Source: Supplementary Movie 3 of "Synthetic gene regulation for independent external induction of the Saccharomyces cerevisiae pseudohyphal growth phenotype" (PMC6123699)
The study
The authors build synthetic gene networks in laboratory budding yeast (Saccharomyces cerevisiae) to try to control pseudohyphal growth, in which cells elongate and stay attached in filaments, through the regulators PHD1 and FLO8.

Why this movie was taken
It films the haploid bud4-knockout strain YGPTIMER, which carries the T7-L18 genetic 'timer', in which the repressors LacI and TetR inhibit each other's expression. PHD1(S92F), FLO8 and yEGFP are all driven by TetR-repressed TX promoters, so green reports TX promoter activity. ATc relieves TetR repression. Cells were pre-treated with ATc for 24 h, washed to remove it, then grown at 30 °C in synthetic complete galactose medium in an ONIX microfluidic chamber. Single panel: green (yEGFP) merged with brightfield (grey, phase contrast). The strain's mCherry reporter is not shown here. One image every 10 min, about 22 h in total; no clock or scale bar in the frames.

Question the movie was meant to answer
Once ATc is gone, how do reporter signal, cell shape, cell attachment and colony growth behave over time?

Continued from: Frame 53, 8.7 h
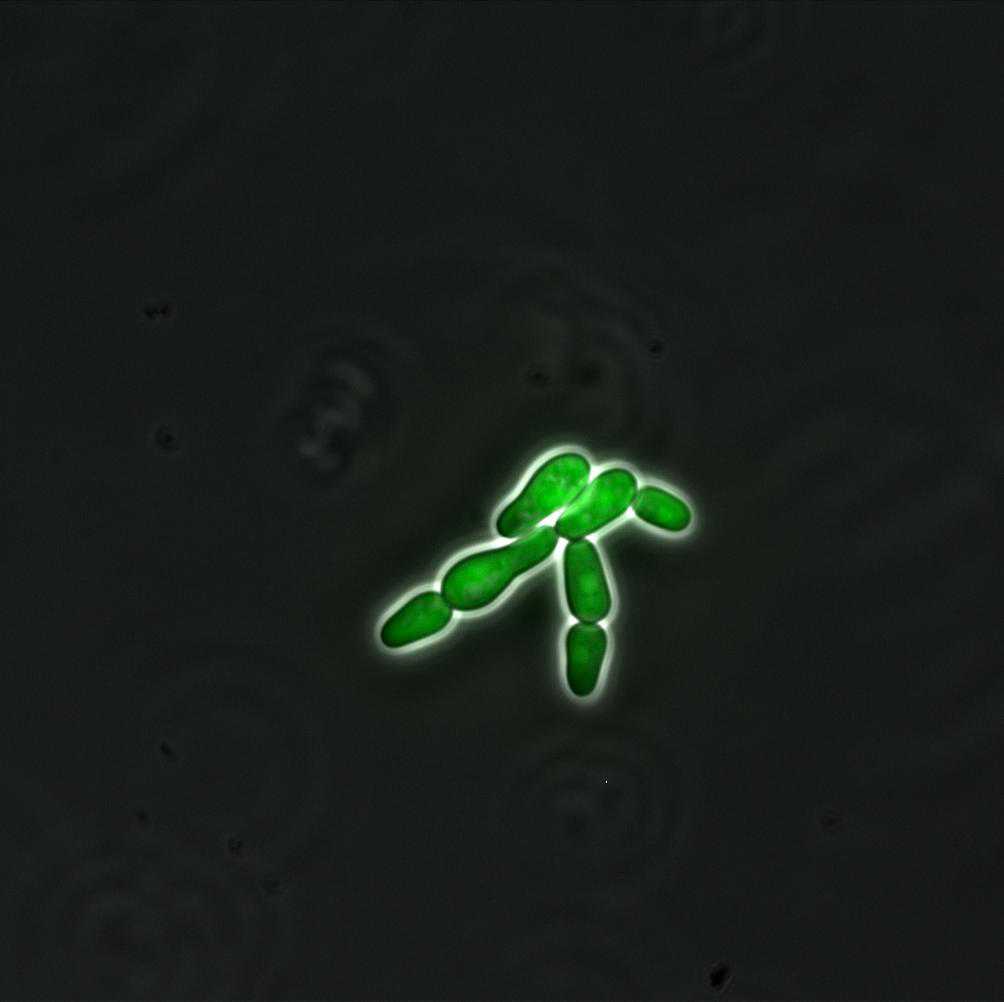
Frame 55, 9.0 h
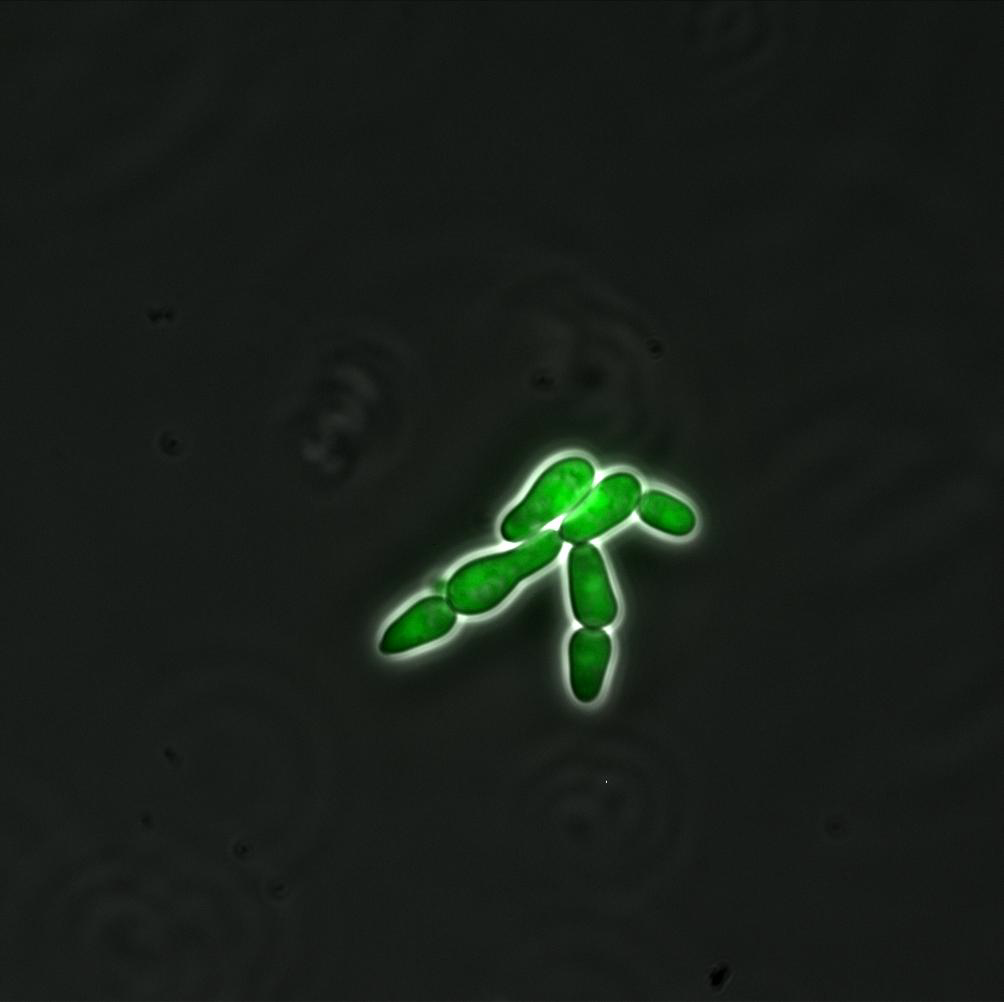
The clubbed rod has entered a second budding cycle: a tiny bump containing yEGFP appears at its swollen pole by 9.0 h, just beside the neck of its first daughter. That daughter emerged at about 6.8 h, so rebudding took roughly 2.2 h, far less than the cell's long initial delay. The new bud supports the earlier reading that the growth pause covered mitosis and division. Mothers budding in a bipolar pattern can reuse a pole, so this site fits loss of Bud4 but does not by itself exclude axial budding. The attached older daughter means the new bud would begin a side branch.

That daughter also changes in the last ten minutes: its far end becomes more pointed and it lengthens by perhaps a tenth. Polarized growth has probably resumed at its distal pole, possibly before budding, though tilt or focus could contribute.

The other cells neither bud nor clearly grow. yEGFP shows no sustained fall. The bump's signal probably comes from inherited cytoplasm, so it does not show that the TX promoters are active.

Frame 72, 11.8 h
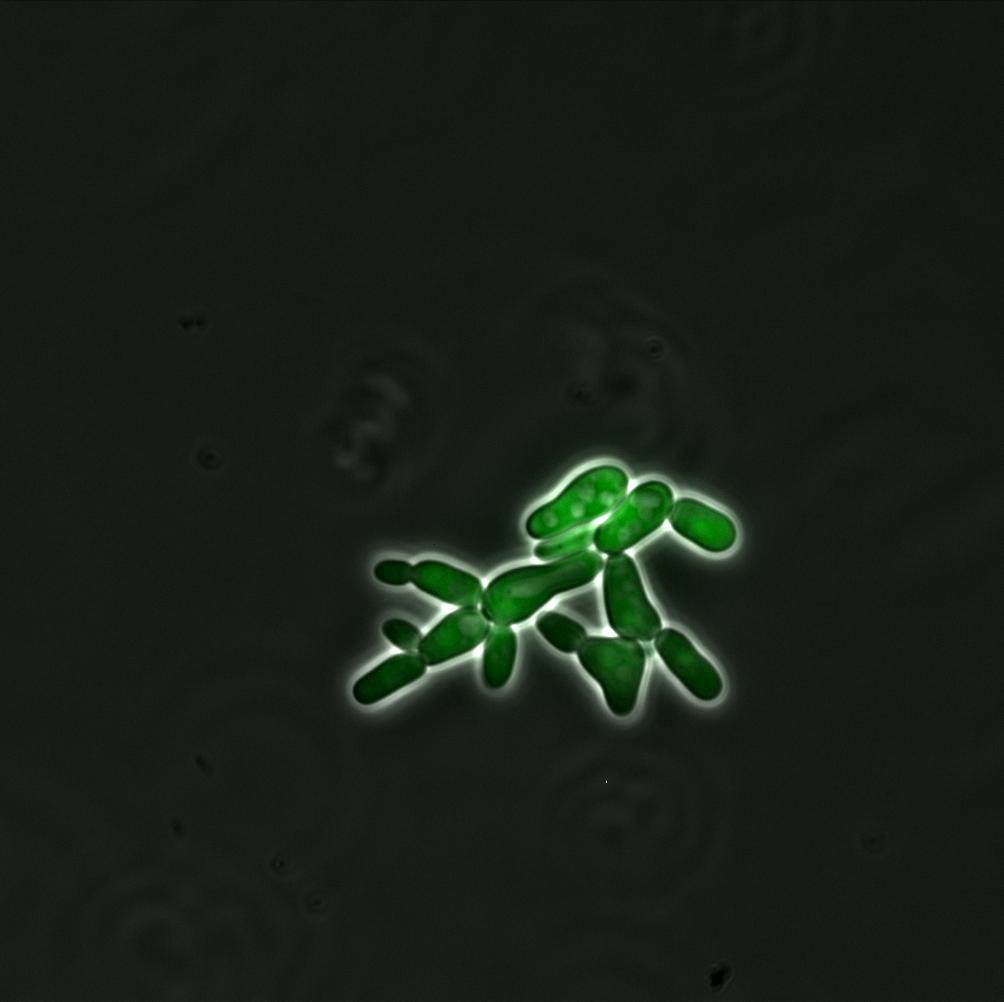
The two chain-forming lineages have left their slow phase and are branching quickly: cells and buds rise from eight to fifteen in under three hours, all still clustered. The clubbed rod's first daughter buds at its pointed tip by 9.2 h, confirming renewed polar growth, then again beside that neck by 11.3 h. The rod's side branch lengthens and buds distally, while another bud appears at the rod's junction with its first daughter, probably from the rod.

Not all budding extends the chains outward. The mother's first daughter buds beside her distal neck by 10.0 h; her own daughter swells asymmetrically, then buds from its proximal shoulder. A slim cell emerging between the mother and the unbudded rod has an unclear parent. From about 9.8 h the unbudded rod fills with large round bodies that exclude yEGFP, probably enlarged vacuoles, a change its dividing neighbours do not share to the same degree.

yEGFP is now dimmest in the youngest, fastest-dividing branches and brightest in the slow founders at the centre: the unbudded rod, the mother and her second daughter. Summed over the colony the reporter hardly changes while total cell area nearly doubles, so this gradient is mainly dilution by growth with little net synthesis, as TetR recovery would predict. Yet several new cells remain elongated, so inherited Phd1 and Flo8, or low continuing expression, may still suffice.

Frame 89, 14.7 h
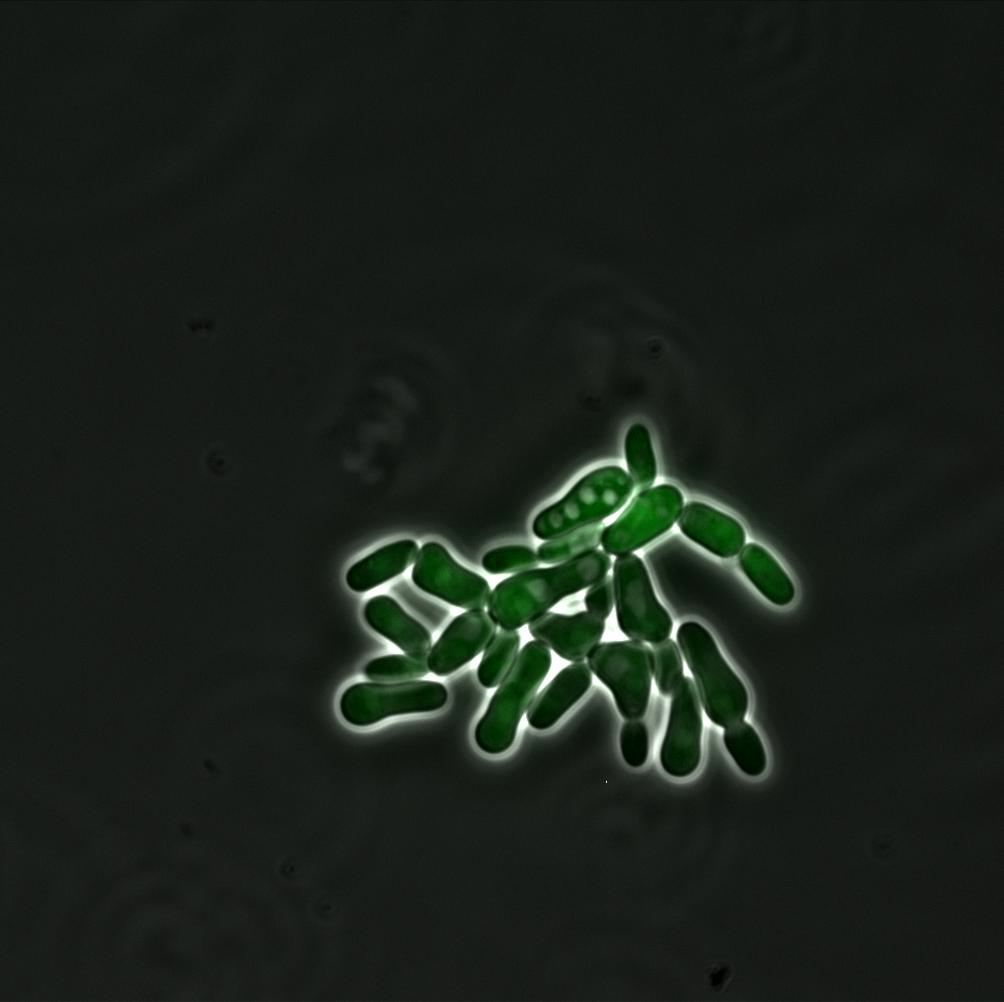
The lineages are dividing in overlapping cycles, taking the cluster from fifteen to about twenty-six cells and buds. Even the mother's second daughter, quiet since about 5 h, buds distally by 12.3 h and extends her chain. A bud emerging between the mother and the old rod by 13.7 h has an uncertain parent.

Repeated budding at the same poles makes the colony a crowded fan and begins to turn daughters off their necks. The first daughter's outer daughter steepens and leaves her neck from about 12.2 h, as a small bud grows between her and the wedge-shaped cell; cells on the clubbed rod's branches tilt between 12.8 and 13.8 h. Some septa have probably parted, under mechanical pushing, weakening adhesion or both, though the cells stay clustered.

yEGFP falls further, to its lowest in the newest branches, while its sum over the colony stays nearly constant, the signature of a stable protein being shared out. The old rod is the exception: it loses about half its signal without enlarging, and the mother is now brighter. Unless it has budded, turnover is likely; general bleaching would have lowered the colony's sum unless synthesis replaced the loss. The strain's mCherry, recorded in a companion movie of this colony, starts to rise at about 12-13 h, first in the first daughter's branch. If it reports the opposing arm of the circuit, TetR is regaining control. Yet many dim cells are long or clubbed, so morphology has not reverted to ovoid yeast.

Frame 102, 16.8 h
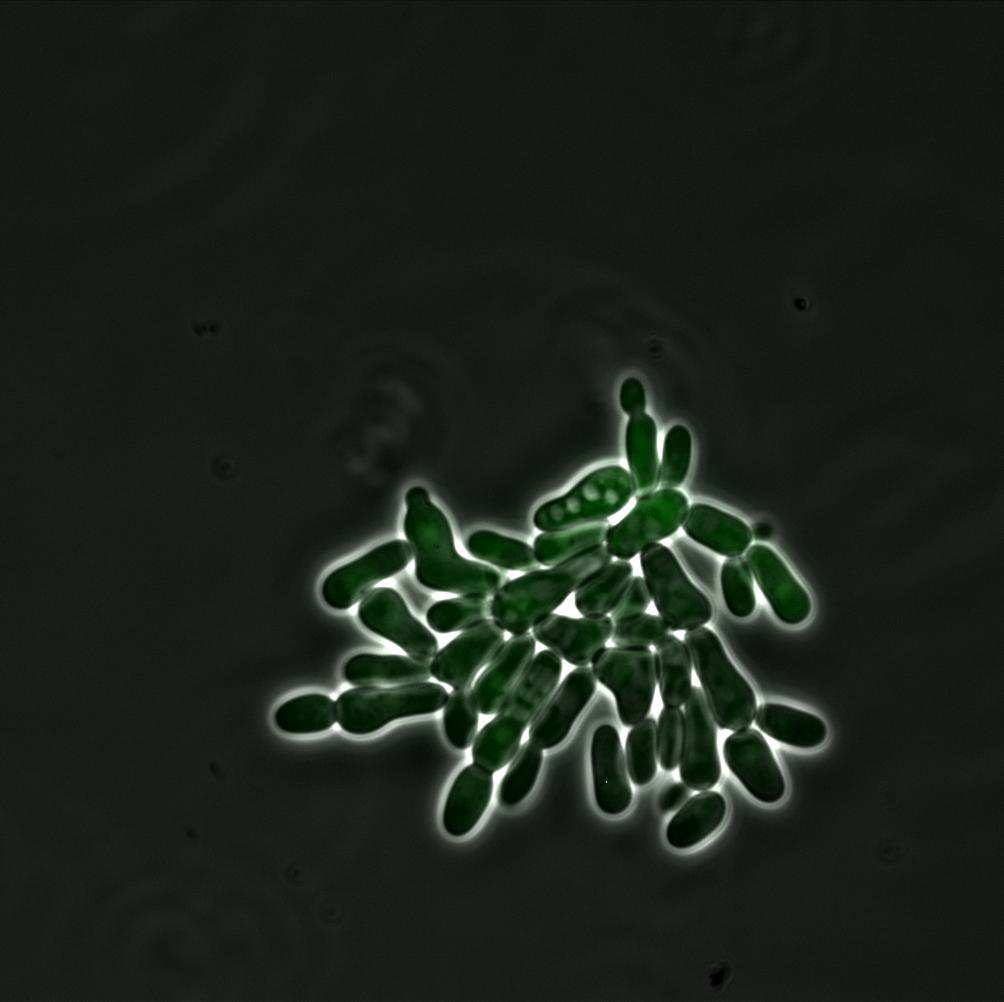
The fan is still dividing on overlapping cycles, growing from about twenty-six to forty-odd cells and buds, or a doubling time near three hours. Buds repeatedly use cell ends and shoulders beside old necks, so outward chains and side branches form together. One lower rod buds at its tip by 15.3 h; that bud grows fast until about 16.2 h and then slows. The topmost cell buds distally by 16.5 h.

Attachment is partly giving way. The wedge-shaped cell's daughter is displaced from her neck by 16.2 h as a new bud grows there, supporting septum parting under growth pressure. She stays within the cluster, so residual adhesion or simple crowding could hold her.

yEGFP falls further and is faintest in new buds, consistent with dilution outpacing synthesis. The heavily vacuolated cell also dims without clear growth, which suggests turnover or bleaching contributes. Shape responds less clearly: some new daughters are short ovals, others slender, and several buds are unfinished. The elongation programme may be weakening unevenly, but it has not been lost.

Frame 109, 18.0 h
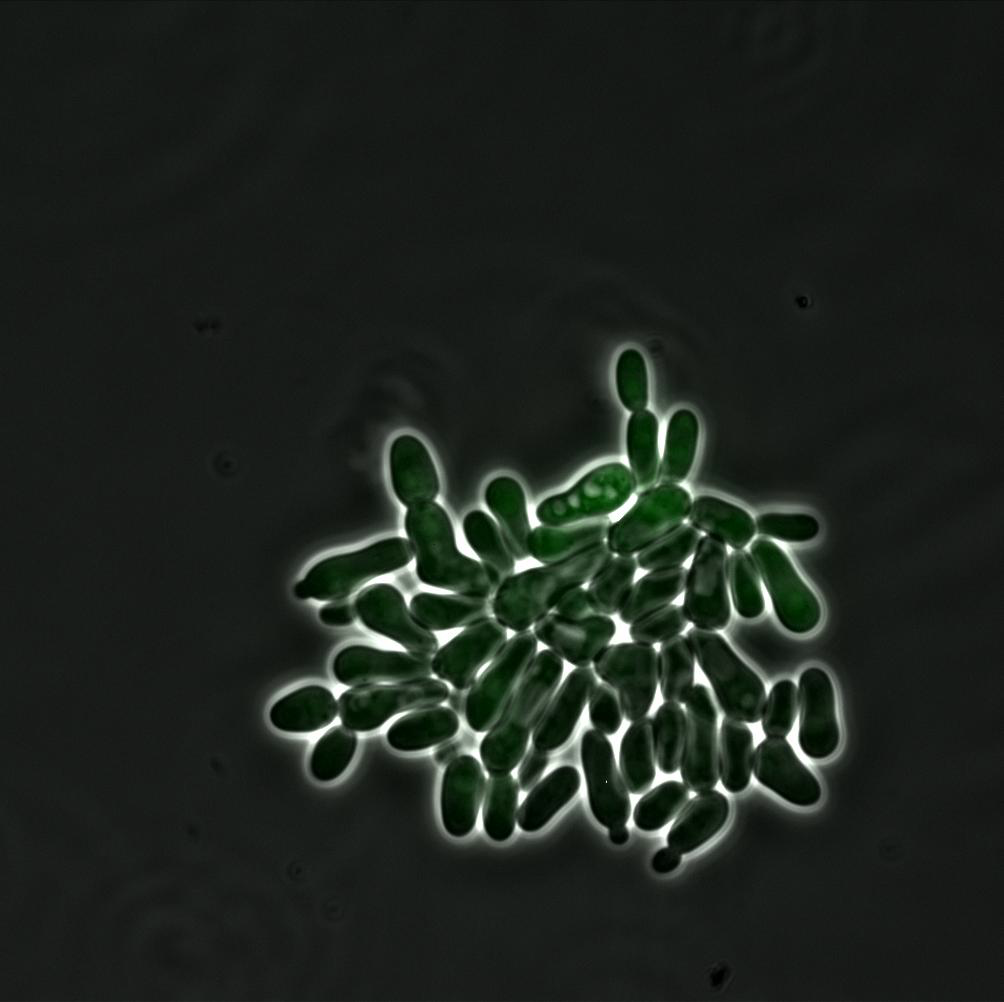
The fan keeps growing at close to its earlier pace, from forty-odd to roughly fifty-five cells and buds, with new buds still arising mostly at cell ends or beside old necks. The angled upper cell's tip bud expands fastest until about 17.3 h, then slows, while long cells at the lower edge open distal buds by 17.8-18.0 h.

Attachment loosens further as daughters swing aside. The upper one turns upright by 17.0 h and the lower one by about 17.3 h, each before a sister bud is obvious at its base. Septum weakening may therefore release strain already stored by crowding; bud pressure need not act alone, although small buds could be hidden. The daughters remain clustered.

yEGFP is faint in the outer daughters and persists most in the vacuolated old cell and its neighbours, still consistent with dilution exceeding synthesis. Shape remains mixed: the angled cell's bud is a broad oval, whereas the right-hand one is slender, although both are dim. Current reporter level therefore does not predict each cell's polarity.

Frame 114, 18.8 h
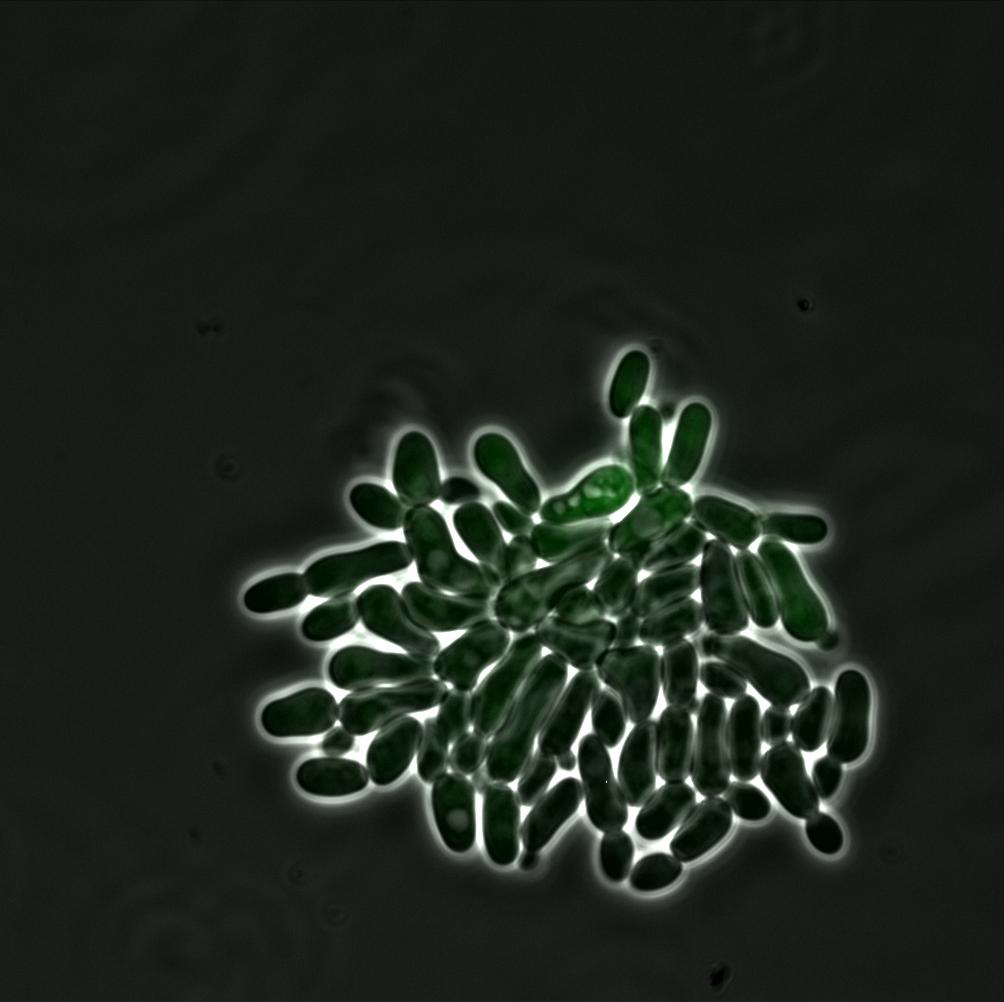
The fan is in a burst of budding, growing from roughly 55 to about 65-70 cells and buds. Buds that opened on the lower edge near 18.0 h become short ovals, and the left-hand long cell's tip bud becomes more slender. The tapered lower-right cell buds at its outer tip by 18.3 h. The angled upper cell shows two buds flanking its first daughter's neck by 18.5 h, so one pole has probably been used repeatedly, starting side branches.

Daughters continue to break alignment. The topmost one tilts from 18.2 h, well before a faint possible bud shows at her mother's tip. The upper club-shaped cell swings outward between 18.7 and 18.8 h, exposing a small cell at its base. So abrupt a move suggests strain released as a septum or adhesion yields, perhaps with that small cell pushing.

yEGFP stays faint in new buds and strongest in the vacuolated cell. That cell dimmed for hours without enlarging, so it is no simple store of undiluted reporter; it now stands out because its own loss has stopped while its relatives keep diluting theirs. The relatively bright right-hand club also buds by 18.8 h, so retained reporter does not mark arrested cells. The short ovals hint at weaker elongation, but they are unfinished.

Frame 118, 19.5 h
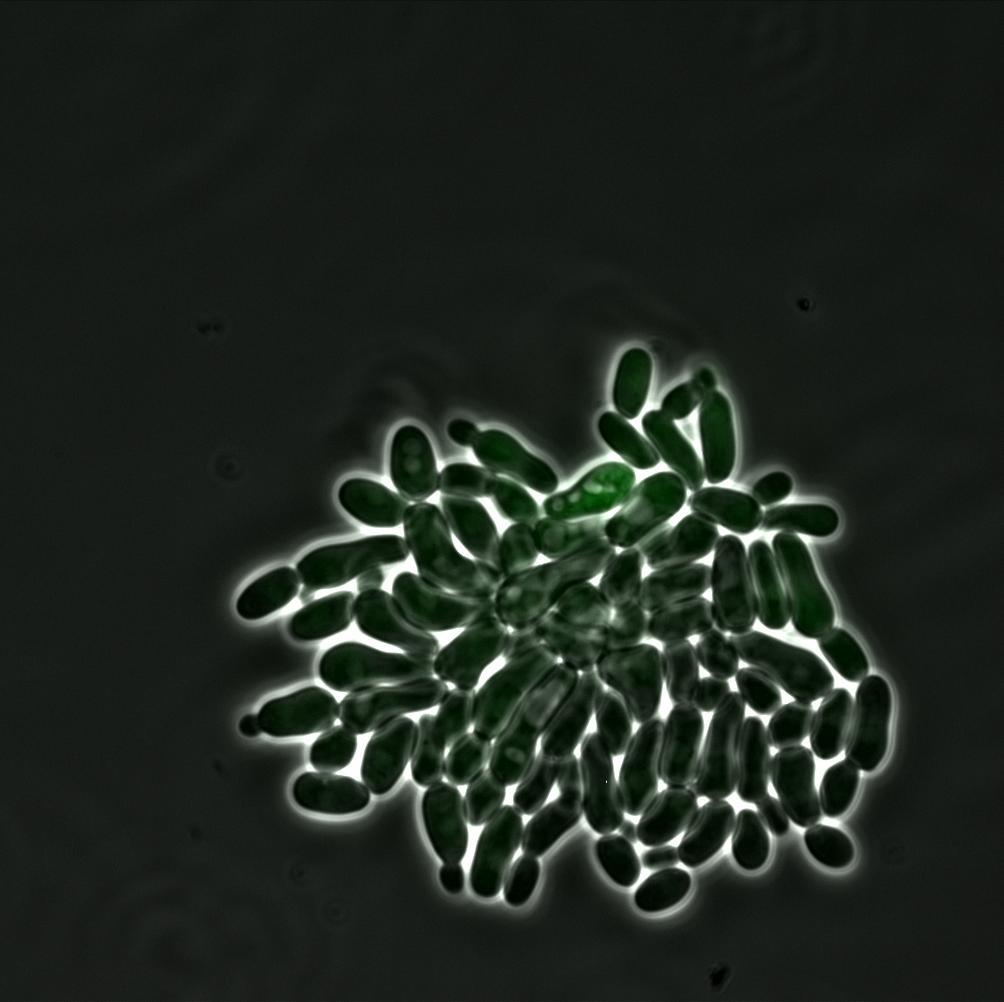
The colony stays in its budding burst, reaching roughly 80 cells and buds, and new sites remain cell tips or shoulders beside old necks. The upper club buds at its tip by 19.2 h; a leftmost broad cell and a lower-left cell follow by 19.3 h. The right-hand club's bump becomes an oblong bud within about 40 minutes, so polarized growth is still available.

Between 19.3 and 19.5 h the topmost rods splay abruptly, exposing an oblong cell beside the vacuolated cell. Part of it was visible from 19.0 h, so it probably grew partly hidden and helped wedge the rods apart once a septum or adhesion yielded.

The right-hand club dims as its bud fills, consistent with dilution, whereas the vacuolated cell stays brightest without budding. Several dim lower-edge buds have broadened into short ovals, strengthening the case for fading elongation there, though long, dim neighbours keep shapes set earlier by their walls.

